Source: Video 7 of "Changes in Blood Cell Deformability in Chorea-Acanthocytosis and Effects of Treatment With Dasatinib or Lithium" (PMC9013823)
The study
The authors measure how blood cells from five patients with chorea-acanthocytosis (VPS13A disease) and from healthy donors respond to flow in microfluidic channels, before, during and after off-label treatment with dasatinib or lithium. In the shape analysis, single red blood cells are filmed at low shear stress and sorted by eye: normal-looking (normocytes) or with thorn-like protrusions (acanthocytes), and deformed by flow or keeping their resting shape.

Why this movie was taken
It is one of eight example movies for that sorting, and shows a cell classed as an acanthocyte. The donor and treatment are not stated. Images are greyscale with no fluorescent marker. The top strip shows the channel (10 × 10 µm cross-section; about 435 µm tracked near the end of a 5 mm channel), scale bar 20 µm. The lower inset is an enlarged view of the cell, scale bar 10 µm. The printed clock runs from 0 to 1225 ms over 246 frames (about 5 ms per frame).

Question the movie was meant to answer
What shape does this acanthocyte have while it travels along the channel, and does that shape change or stay the same?

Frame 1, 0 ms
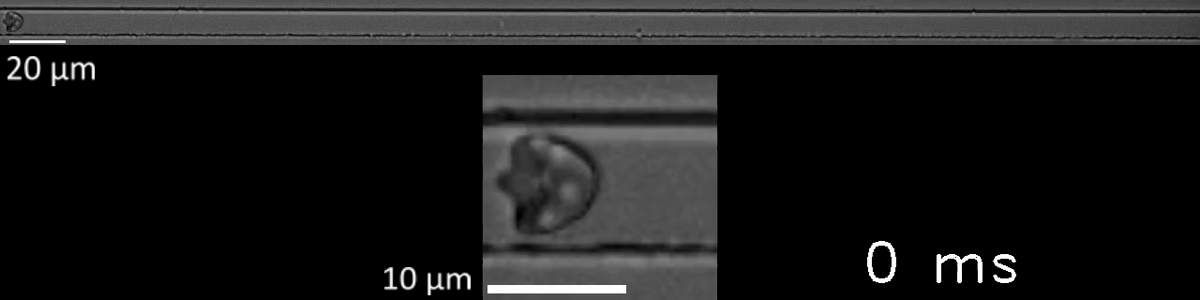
A red blood cell is a flexible bag of haemoglobin solution with no nucleus. Its lipid bilayer is tethered to a spectrin-actin network through ankyrin and band 3 complexes and protein 4.1 junctions. With surplus membrane area and an elastic skeleton, a healthy cell in a narrow channel can fold into a parachute or slipper under shear and recover its disc shape afterwards. In chorea-acanthocytosis, loss of VPS13A, a bridge-like lipid transporter at membrane contact sites, is associated with altered Lyn kinase signalling, band 3 phosphorylation and skeletal anchoring, and some cells grow thorns. The 10 µm channel tests whether flow can bend this acanthocyte or whether it keeps its resting shape.

The cell is already under confinement, roughly 7 µm across and leaving only thin fluid gaps at the walls. Its presumed leading side is a smooth dome, while its trailing side is indented and irregular, with a blunt knob and dark, lumpy edges. The dome and hollow rear resemble a parachute, suggesting that flow has bent the membrane, and the knob fits an acanthocyte protrusion. One frame cannot separate flow-induced bending from a fixed, cup-like resting shape; patchy internal brightness probably reflects uneven thickness and membrane folds.

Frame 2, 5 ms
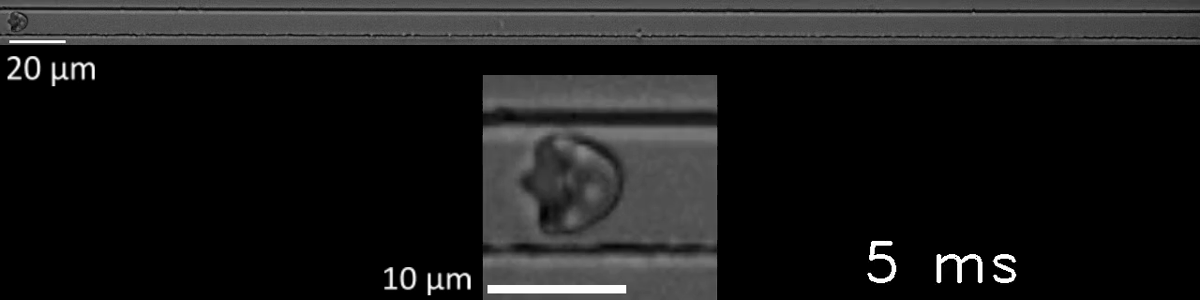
The cell is carried forward by the suspending fluid almost as a rigid body. It advances about 1.7 µm in 5 ms, roughly 0.35 mm/s, with the dome in front, which confirms the presumed leading side. The dome, the trailing knob and the bright patches inside all move by nearly the same amount, so the cell neither tumbles nor visibly circulates its membrane around its contents. The knob looks slightly more pointed, but that is too small to count as remodelling.

Keeping its shape this briefly does not show that the cell is stiff. Healthy red cells typically take around 100 ms to relax after being deformed, so even a soft cell in steady flow could look unchanged over 5 ms. The membrane and spectrin skeleton are probably near a balance with viscous and pressure forces, or simply holding a cup-like resting shape. The rest of the run should help show whether the form is stable, though without a view at rest, stability alone cannot separate these two.

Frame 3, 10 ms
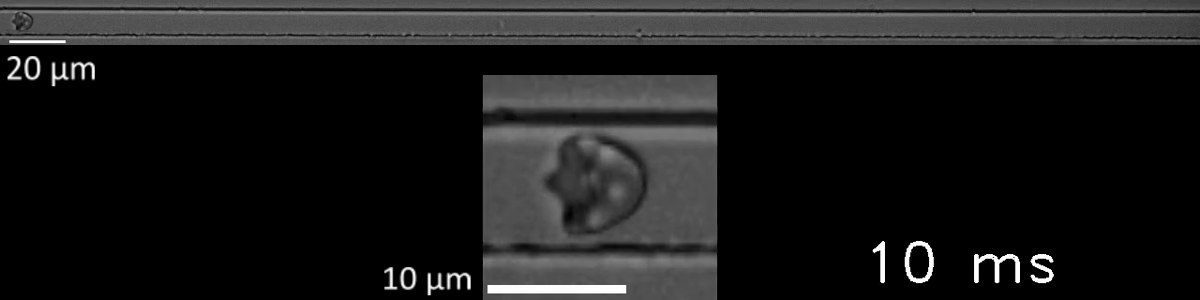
The cell keeps travelling as one unit, with no resolvable change of shape. It advances about another 1.7 µm, again close to 0.35 mm/s, so the flow carrying it is steady. The front dome, the bright internal patches and the pointed trailing knob keep their positions relative to one another, and the cell stays about 7 µm wide with a similar gap on either side. It is neither rotating nor drifting towards a wall.

The knob still points backwards near the channel axis and is as pointed as before, so it is probably a real membrane projection held by the local skeleton and bilayer curvature, not a passing ripple. Ten milliseconds remains well below the roughly 100 ms over which healthy red cells typically relax, so this persistence still cannot tell a stiff, fixed shape from a flow-bent cell in steady state.

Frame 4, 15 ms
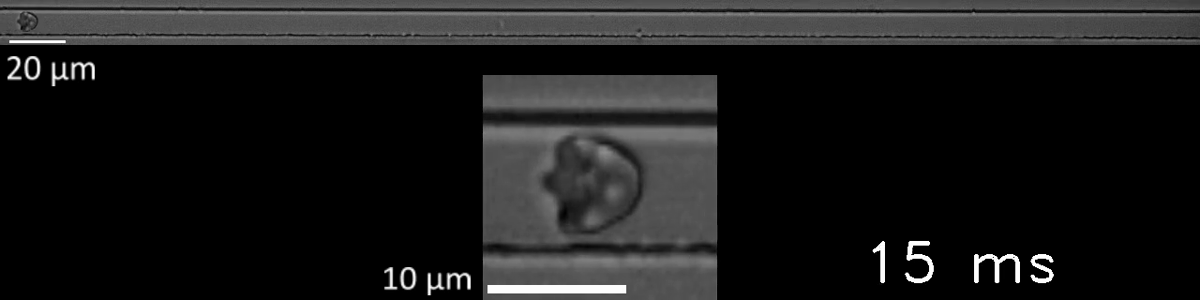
The acanthocyte is still carried forward as a single unit, moving roughly another 1.7 µm with no resolvable change in its overall form. The dome-to-knob length and the width both stay near 7 µm. The internal bright patches also keep their places behind the front membrane, so there is no sign of tumbling or of membrane circulating around the haemoglobin.

The trailing knob looks blunter than 5 ms ago, but its base and position are unchanged. Because its tip looked blunt at the start and pointed in the two frames since, its sharpness is not a reliable measure of shape; a slight shift in focus or tilt could account for it, as could a small membrane fluctuation. What persists is the projection itself, which fits a thorn supported by local membrane curvature and skeletal attachment. Fifteen milliseconds is still too short to tell a fixed resting shape from one held steadily by flow.

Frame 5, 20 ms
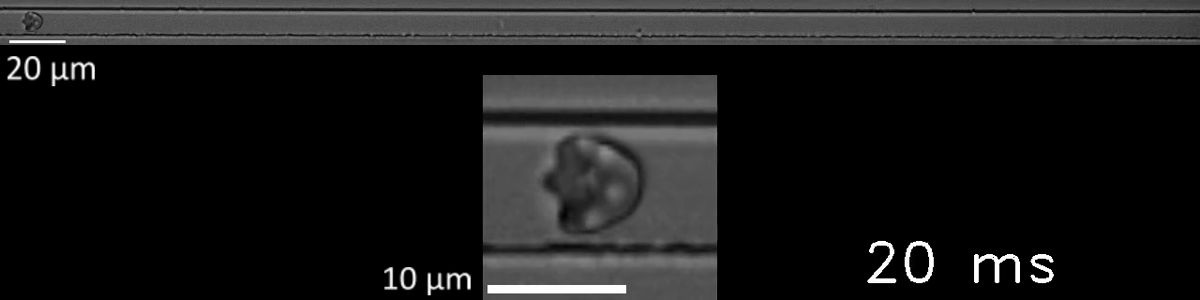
The acanthocyte keeps gliding dome-first without resolvable deformation or rotation, covering about another 1.7 µm. Since the start it has travelled roughly one cell length at a steady 0.35 mm/s. The trailing knob and the dark lobes on either side of it hold their places, as do the internal bright patches, so neither the scalloped rear nor the smooth front is being remodelled at this timescale.

One point refines the earlier notes: outlasting the roughly 100 ms relaxation time will not by itself settle whether the cell is stiff. If it has moved at about this speed through most of the 5 mm channel, it has already been in flow for some 13 s, ample time for even a soft cell to reach a steady shape. Its constancy therefore probably reflects a balance reached well upstream, whether that is a flow-bent cup carrying a thorn or a resting form the skeleton does not yield.

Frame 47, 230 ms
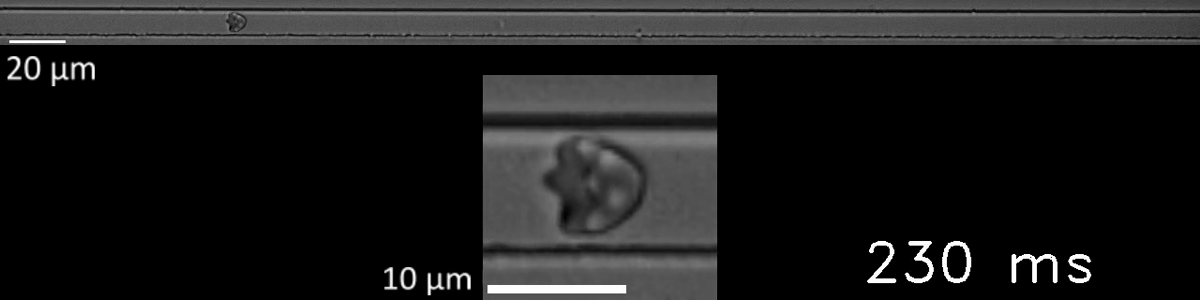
The acanthocyte has kept the same form and almost the same orientation while the flow carried it about 73 µm, some ten cell lengths, in 210 ms. Its speed is still 0.35 mm/s, so the driving flow is steady. The smooth front dome, the scalloped rear with its knob and the main bright patches keep their arrangement, but the cell rocks slightly as it travels: it tilts about 4° in the plane of view by 170 ms and has partly swung back by 230 ms, with the knob displaced sideways by some 0.4 µm. The knob's sharpness still varies from frame to frame without any lasting trend.

This longer interval is stronger evidence against tumbling, rolling or membrane circulation than the first 20 ms. Near the channel axis, shear on opposite sides of the cell is nearly balanced, leaving little net torque, and an uneven cell would probably feel just enough to rock. The knob has now persisted beyond the typical relaxation time, which supports a stable thorn, probably held by local skeletal anchoring and membrane curvature. The constant load still cannot show whether the cup shape is flow-bent or a resting form.

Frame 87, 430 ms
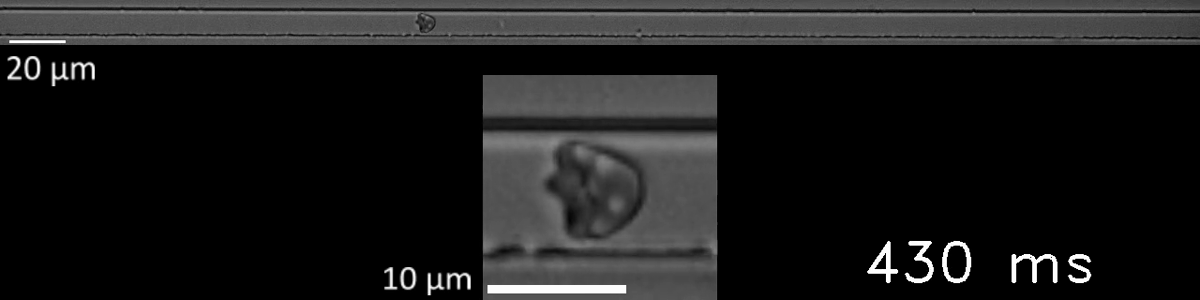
The acanthocyte keeps its overall form, but its front has become slightly lopsided. The flow carries it another 69 µm in 200 ms, still near 0.34 mm/s, dome-first with the trailing knob and flanking lobes in place. One shoulder of the dome now slopes more obliquely toward the front, and the bright patches on that flank have slipped back by about 0.3 µm while the patch on the opposite flank has moved forward by about 0.4 µm. Both features hold through the last 20 ms, so they exceed frame-to-frame flicker.

Opposite flanks moving in opposite directions along the channel mean that the cell is tilting by about 4° in the plane of view, with a small skew of its outline. A roll about the flow axis alone would not shift features along that axis. The skew could be slight elastic shear of the membrane under uneven drag, or an out-of-plane tilt seen in projection, and one viewing direction cannot separate them. Tumbling or sustained membrane circulation remains unsupported. The cell also passes wall roughness without visibly slowing or sticking, and the thorn-bearing rear persists, probably through skeletal support.

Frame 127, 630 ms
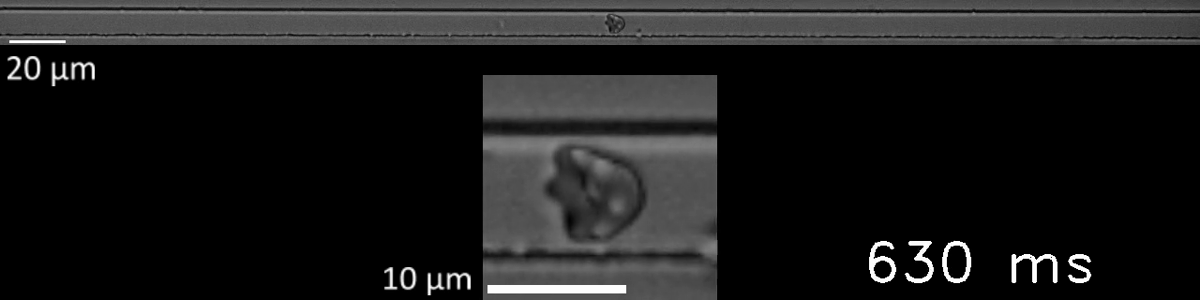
The acanthocyte is still travelling dome-first as one unit, with its front still lopsided. The sloping shoulder is a little flatter than at 430 ms, so the front narrows to an off-axis, blunter corner, and the same profile holds through the last 20 ms. The tilt grew for part of this interval, reaching about 6° near 530 ms, when the flank patches stood some 0.6 µm from their starting places in opposite directions along the channel; by 630 ms it has begun to ease while the skewed outline remains. The knob and its flanking lobes are still recognisable, and the cell covers about another 69 µm, still near 0.34 mm/s.

The tilt and the skew do not run exactly together, so the cell is probably not rocking as a perfectly rigid body: slight elastic shear of the dome, or an out-of-plane tilt, must accompany the turn. Either way, the motion takes hundreds of milliseconds, probably far slower than the local shear would drive a freely circulating membrane. The thorn-bearing rear stays intact, perhaps held by its skeleton, although low stress in its wake could also spare it.

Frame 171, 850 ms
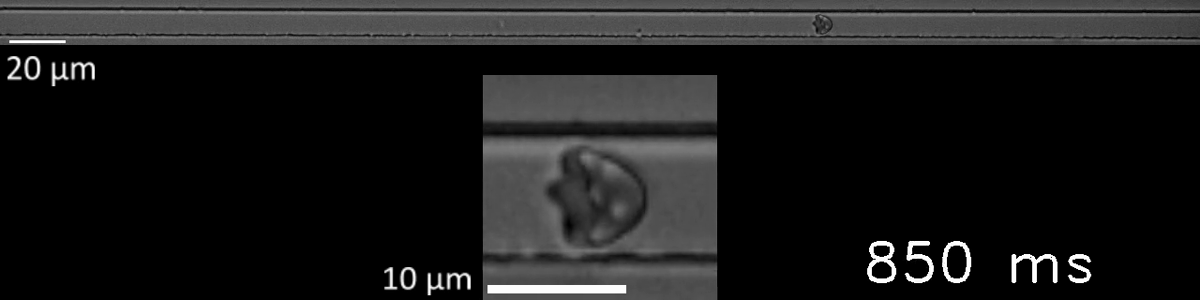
The acanthocyte still travels dome-first as one unit, and it has rocked back so that its lopsided front has partly evened out. The bright flank patches have returned to within about 0.2 µm of their starting places along the channel, and the cell's tilt has passed through zero to about 2° the other way. The blunt corner has softened into a broader dome and the cell looks slightly wider across the channel, though the foremost point remains off-centre by about 0.4 µm compared with the start. This profile holds through the last 20 ms, so it is not flicker. The cell covers about another 75 µm, still near 0.34 mm/s, with the trailing knob and flanking lobes recognisably in place.

This recovery argues against lasting yielding of the front membrane: tilt and skew are both largely reversible. A slow rock of a lumpy cell, with a small elastic adjustment of the dome or an out-of-plane tilt, could explain both phases. The basic thorn-bearing form has now lasted many typical relaxation times, so it is stable under this flow, though whether flow created the cup remains unresolved.

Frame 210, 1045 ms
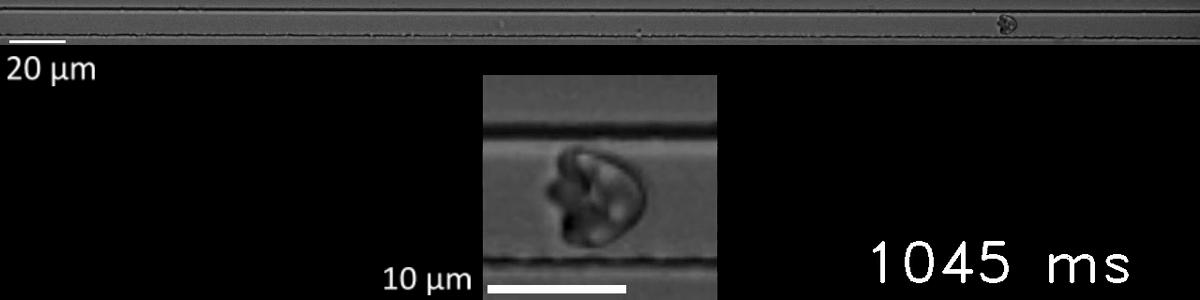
The acanthocyte keeps its dome-first, thorn-bearing form and has begun a second small swing. Its tilt reached about 3.5° near 945 ms, close to the early tilt at 170 ms, and has since fallen to about 1°. The outer outline has barely changed since 850 ms, but the dark fold between the knob and the dome has deepened, the trailing lobe on one side looks fuller and darker, and the central knob appears rounder. This arrangement persists broadly over the last 20 ms, beyond the usual flicker, and the whole cell now resembles its appearance at 230 ms.

Returning to an earlier appearance supports slow, reversible rocking about a preferred orientation. The patch facing us stays within a few tenths of a micrometre of its place, so the cell has not rolled far or carried its membrane steadily round. The deeper fold may be a real crease behind the dome or a change in the depth at which we see it. The cell covers about another 67 µm, still near 0.34 mm/s, and its thorns probably stay supported by the skeleton. Whether flow created the cup remains open.

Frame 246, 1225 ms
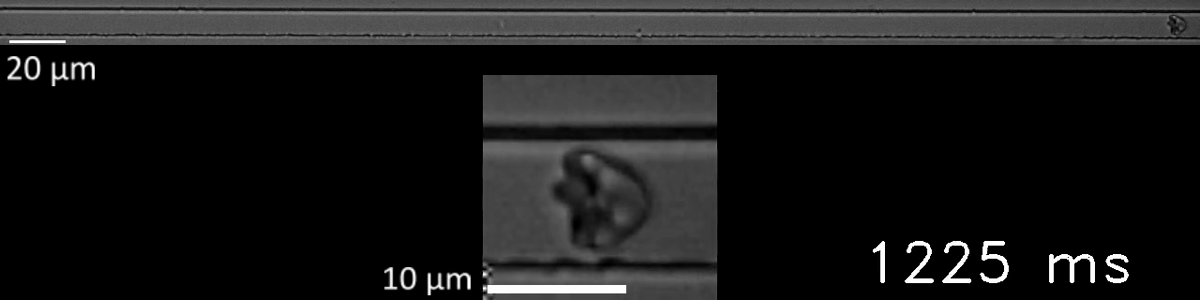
The acanthocyte reaches the end of the tracked stretch still dome-first and thorn-bearing, but its front has become lopsided again. One shoulder slopes more obliquely than at 1045 ms, the internal folds look much darker beside the knob and near the cell's centre, and this arrangement holds through the last 20 ms. The cell's tilt is close to where it began, yet its skew is the largest of the run, so rocking in the plane of view cannot explain this last change alone. Slight elastic shear with a deepening fold behind the dome would fit, as would an out-of-plane tilt.

The cell covers a further 60 µm or so, making about 420 µm at a steady 0.34 mm/s without tumbling. Its basic shape is therefore stable over 1.2 s: a smooth front and a scalloped rear with a persistent knob, probably supported by local skeletal organisation and membrane curvature. Holding one end forward is itself informative, because the acanthocytes this study shows as undeformed turn over in the channel; it favours a cup held by flow over a rigid resting shape. Stability under constant load still does not measure stiffness, which would need a view at rest or a change in flow.

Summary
A red blood cell's shape is set by its bilayer, the spectrin-actin skeleton anchored to it, and the fluid forces acting on both. In chorea-acanthocytosis, loss of VPS13A is associated with disturbed band 3 phosphorylation and skeletal anchoring (PMC11983514), and some cells grow thorns. Here one acanthocyte, about 7 µm across, travels roughly 420 µm at a steady 0.34 mm/s. At 0 ms it already has a smooth leading dome and a scalloped rear with a central knob and flanking lobes, and this form persists to 1225 ms. Within it, the cell rocks slowly in the plane of view: about 4° one way at 170 ms, 6° the other way near 530 ms and back to about 3.5° at 945 ms. Its outline skews slightly, giving a lopsided front at 430–630 ms that partly evens out by 850 ms and returns at 1225 ms, when the folds behind the dome are darkest. Flank patches move in opposite directions along the channel, which a roll about the flow axis cannot produce alone. Small elastic shear or an out-of-plane tilt probably adds to the rocking. The cell never tumbles, and no sustained membrane circulation is evident.

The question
The cell is a dome-fronted, parachute-like acanthocyte with a knobbed, lobed rear, and its basic shape stays the same: compare 0, 15, 230, 850 and 1045 ms. The changes at 430–630 and 1225 ms are modest; the first is largely reversed, and the last comes too late to know. On whether flow has deformed it, the authors list this movie among their deformed acanthocytes. Their other examples support that: both acanthocytes listed as undeformed turn over as they travel, whereas this cell and the other deformed example keep one end forward. In healthy cells, centred, non-rotating parachute-like shapes are most common near 1 mm/s, and chemically stiffened cells form fewer of them (PMC10252257). Flow bending is therefore the more likely reading, but this movie alone does not prove it, because the cell is never seen at rest or under a different flow. It probably reached its steady shape upstream. A stable shape does not measure stiffness.

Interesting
1. The visible protrusions stay at the rear, while the leading membrane stays smooth. The other deformed example also has a smooth front and an irregular rear, whereas one undeformed acanthocyte carries thorns all round. Flow could tension the front and flatten thorns there, or the thorns may be clustered and orient the cell. The pattern is clear; its cause is uncertain. Stopping or reversing the flow would show whether thorns appear at the front or the cell turns round.

2. The cell rocks through about 10° with roughly 0.8 s between its two similar extremes, without completing a turn. Its uneven shape may create a small torque that confinement and its flow-bent form resist. The rocking is well supported, but the movie covers too few swings to call it periodic. Two-angle imaging or a membrane-bound bead would separate tilt, elastic skew and membrane sliding, and a longer track would test for a rhythm.

3. The knob outlasts typical red cell relaxation although its tip sharpness flickers. Local skeletal support could hold its base while the tip fluctuates, but focus or tilt could cause the flicker. Persistence is well supported; the mechanism is a guess. Faster, higher-resolution imaging, and staining of sorted cells for spectrin and band 3, would test it.

